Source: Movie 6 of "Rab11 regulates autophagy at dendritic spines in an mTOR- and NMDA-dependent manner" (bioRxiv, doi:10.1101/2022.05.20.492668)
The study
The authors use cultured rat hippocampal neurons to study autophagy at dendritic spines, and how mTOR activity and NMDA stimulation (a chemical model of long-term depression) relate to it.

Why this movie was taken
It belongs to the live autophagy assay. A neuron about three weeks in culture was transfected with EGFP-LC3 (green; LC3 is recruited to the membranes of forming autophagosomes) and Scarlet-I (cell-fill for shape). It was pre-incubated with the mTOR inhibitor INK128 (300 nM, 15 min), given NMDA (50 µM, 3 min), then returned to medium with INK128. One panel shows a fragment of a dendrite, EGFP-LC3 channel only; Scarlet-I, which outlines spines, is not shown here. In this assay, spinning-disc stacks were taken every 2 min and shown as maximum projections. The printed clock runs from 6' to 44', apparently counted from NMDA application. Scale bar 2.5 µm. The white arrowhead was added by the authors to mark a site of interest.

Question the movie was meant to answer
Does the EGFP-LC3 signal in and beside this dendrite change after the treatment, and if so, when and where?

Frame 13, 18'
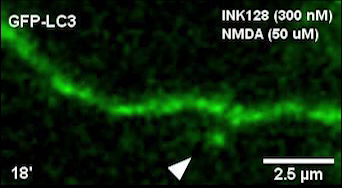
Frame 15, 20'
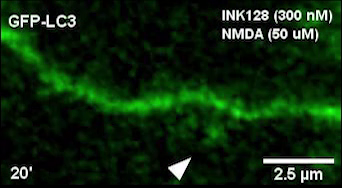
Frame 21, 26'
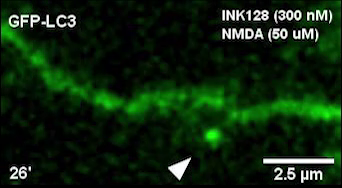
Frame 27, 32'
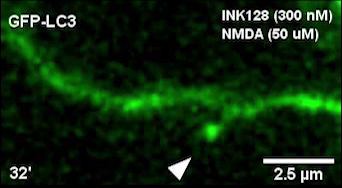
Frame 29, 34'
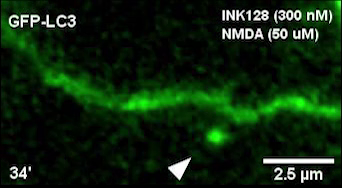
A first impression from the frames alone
An LC3 focus builds over minutes inside one spine and stays there to the end. Frames: LC3 is barely detectable at the site until a weak patch at 16'. It becomes a compact focus at 18', a round punctum outshining the shaft by 26', and is brightest at 44', with no vesicle seen arriving or leaving. Notes: Scarlet-I cell fill does not rise, so swelling is an unlikely cause. Knowledge: lipidated LC3 concentrates on phagophores, and NMDA raises dendritic LC3 puncta in hippocampal cultures. Inference: the membrane is probably built in the spine, roughly 10 min or more after the stimulus, rather than delivered ready-made. A gradual start in such a small compartment is the most consequential event here.

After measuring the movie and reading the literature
An autophagy-marker spot brightens gradually in one spine
In one dendritic spine of one rat neuron, given NMDA while mTOR was blocked, a spot of the autophagosome marker LC3 brightens over roughly ten minutes and stays, which the authors already show in their figure and movies; imaging every two minutes cannot prove that it was built on the spot.

What cannot be tested comes first: whether the spot is a membrane, whether it was made in the spine, and whether the drugs caused it. There is no second marker, no second-scale imaging and no control movie. What can be seen is one spot in one spine of one neuron.

In that spine LC3 does gather. The movie holds 20 time points, each shown twice, and its green channel clips from 26', so I measured the same spine in the almost unclipped field of Movie 5. The signal is near background at 10-14', leaves the noise at 16' and climbs to about 26-28'. Its total gain, about 70 grey levels, compares with at most 13 at 105 other automatically found spine-like spots. Before the late focus change, a rise from 13' to 26-27' followed by a plateau is the best fit, whether raw or divided by shaft or by cell fill. The spine is not swelling: Scarlet-I ends where it began, while green over Scarlet rises from 0.14 to 2.2.

Several measurements cut the other way. Divided by the shaft, a plain ramp does no better than a single step, and a step followed by growth fits nearly as well as a ramp in raw signal. The signal dips at 20' and 30-32'. A faint patch is present at 6-8' and then fades, visible also at 6' in the printed figure. Scarlet dips at 12-14' and recovers as LC3 appears, so the onset may be partly focus. After 36' this branch brightens while other dendrites dim, so the final brightness is not secure. No bright object was found beside the spine before 18', but one as dim as the 16' focus would be missed. None of three other arrowed sites builds in the same sustained way.

The likeliest account is a phagophore or autophagosome largely assembled in this spine, at about even odds; arrival of a dim structure that then grows is the main rival. An LC3 aggregate is also possible.

It is not new. Fig. 5B is this very spine, labelled a new autophagosome emerging; the Movie 6 and 8 stills show it at 18'. The paper counts such events in four conditions, argues for local origin, and concedes that its sampling cannot tell origin from arrival. The authors' commentary says puncta both arrive and emerge in situ. Local, LTD-driven vesicle formation in dendrites is independently known. Only one spot's brightness curve is left.

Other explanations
1. A small, dim LC3 structure arrives (about 14-18') and then grows or is joined by others: 0.28. For: jump at 18', step-plus-ramp fits nearly as well, faint 6-8' patch, transit under 2 min is missed, paper says puncta shuttle. Against: no bright object enters; most of the rise comes after 18'.
2. Non-membrane LC3 aggregate or p62 body, or LC3 on an existing endosome: 0.15. For: overexpressed EGFP-LC3; G120A LC3 forms puncta when autophagy is impaired (PMC6625982). Against: weak promoter and rejection of high expressers (text), more events under treatment in Fig. 5G.
3. Focus, tilt or display scaling as the whole cause: 0.04. It probably shapes onset (Scarlet dip at 12-14') and the late rise, but green/Scarlet rises from 0.14 to 2.2 between 14' and 26-28'.
4. Spine swelling: under 0.02; Scarlet-I ends no higher than it began (28 and 29 units).
5. Presynaptic bouton or neighbouring cell: under 0.03; the spot overlaps the spine's fill, though an untransfected partner cannot be seen and would not carry EGFP-LC3.

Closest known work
Nearest: the source preprint itself (opened), same spine and same reading; only the intensity curve is missing.
PMC11864627 (opened), the authors' 2024 commentary: LC3 puncta can arrive at the spine "but also emerge in situ"; dominant-negative Rab11a abolishes them. States the inference outright.
PMC8814153 (passages read): LTD drives local biogenesis of autophagic vesicles in dendrites, often in shafts within 1 um of spine bases, with small vesicles that look unsealed in spine heads by EM. Same: local, LTD-linked. Differs: the spine evidence is EM of fixed tissue, no single-spine movie in the passages read.
PMC5896254 (search opening only): Rab11A membranes as an autophagosome platform.
PMC6625982 (passages read): LC3 puncta can be non-lipidated aggregates.
PMC10916872, the published MBoC version: could not be opened.
Left as new: one spot's brightness curve.

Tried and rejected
Growth throughout 44 min: not secure; it holds in raw and Scarlet-normalised signal but not against the shaft. Movie 6 peak as a growth measure: rejected, clipped after 26'. My first statement that a ramp simply beats a step: narrowed, because it fails for shaft-normalised signal; only ramp-then-plateau wins throughout for 6-34'. Swelling: rejected. Search beside the spine for an arriving spot: inconclusive for dim objects. Spot displaced towards the neck: left open, channel offset in the shaft varies. Published growth times of single autophagosomes: searches gave no usable number, so no claim that the rate is typical or unusual.

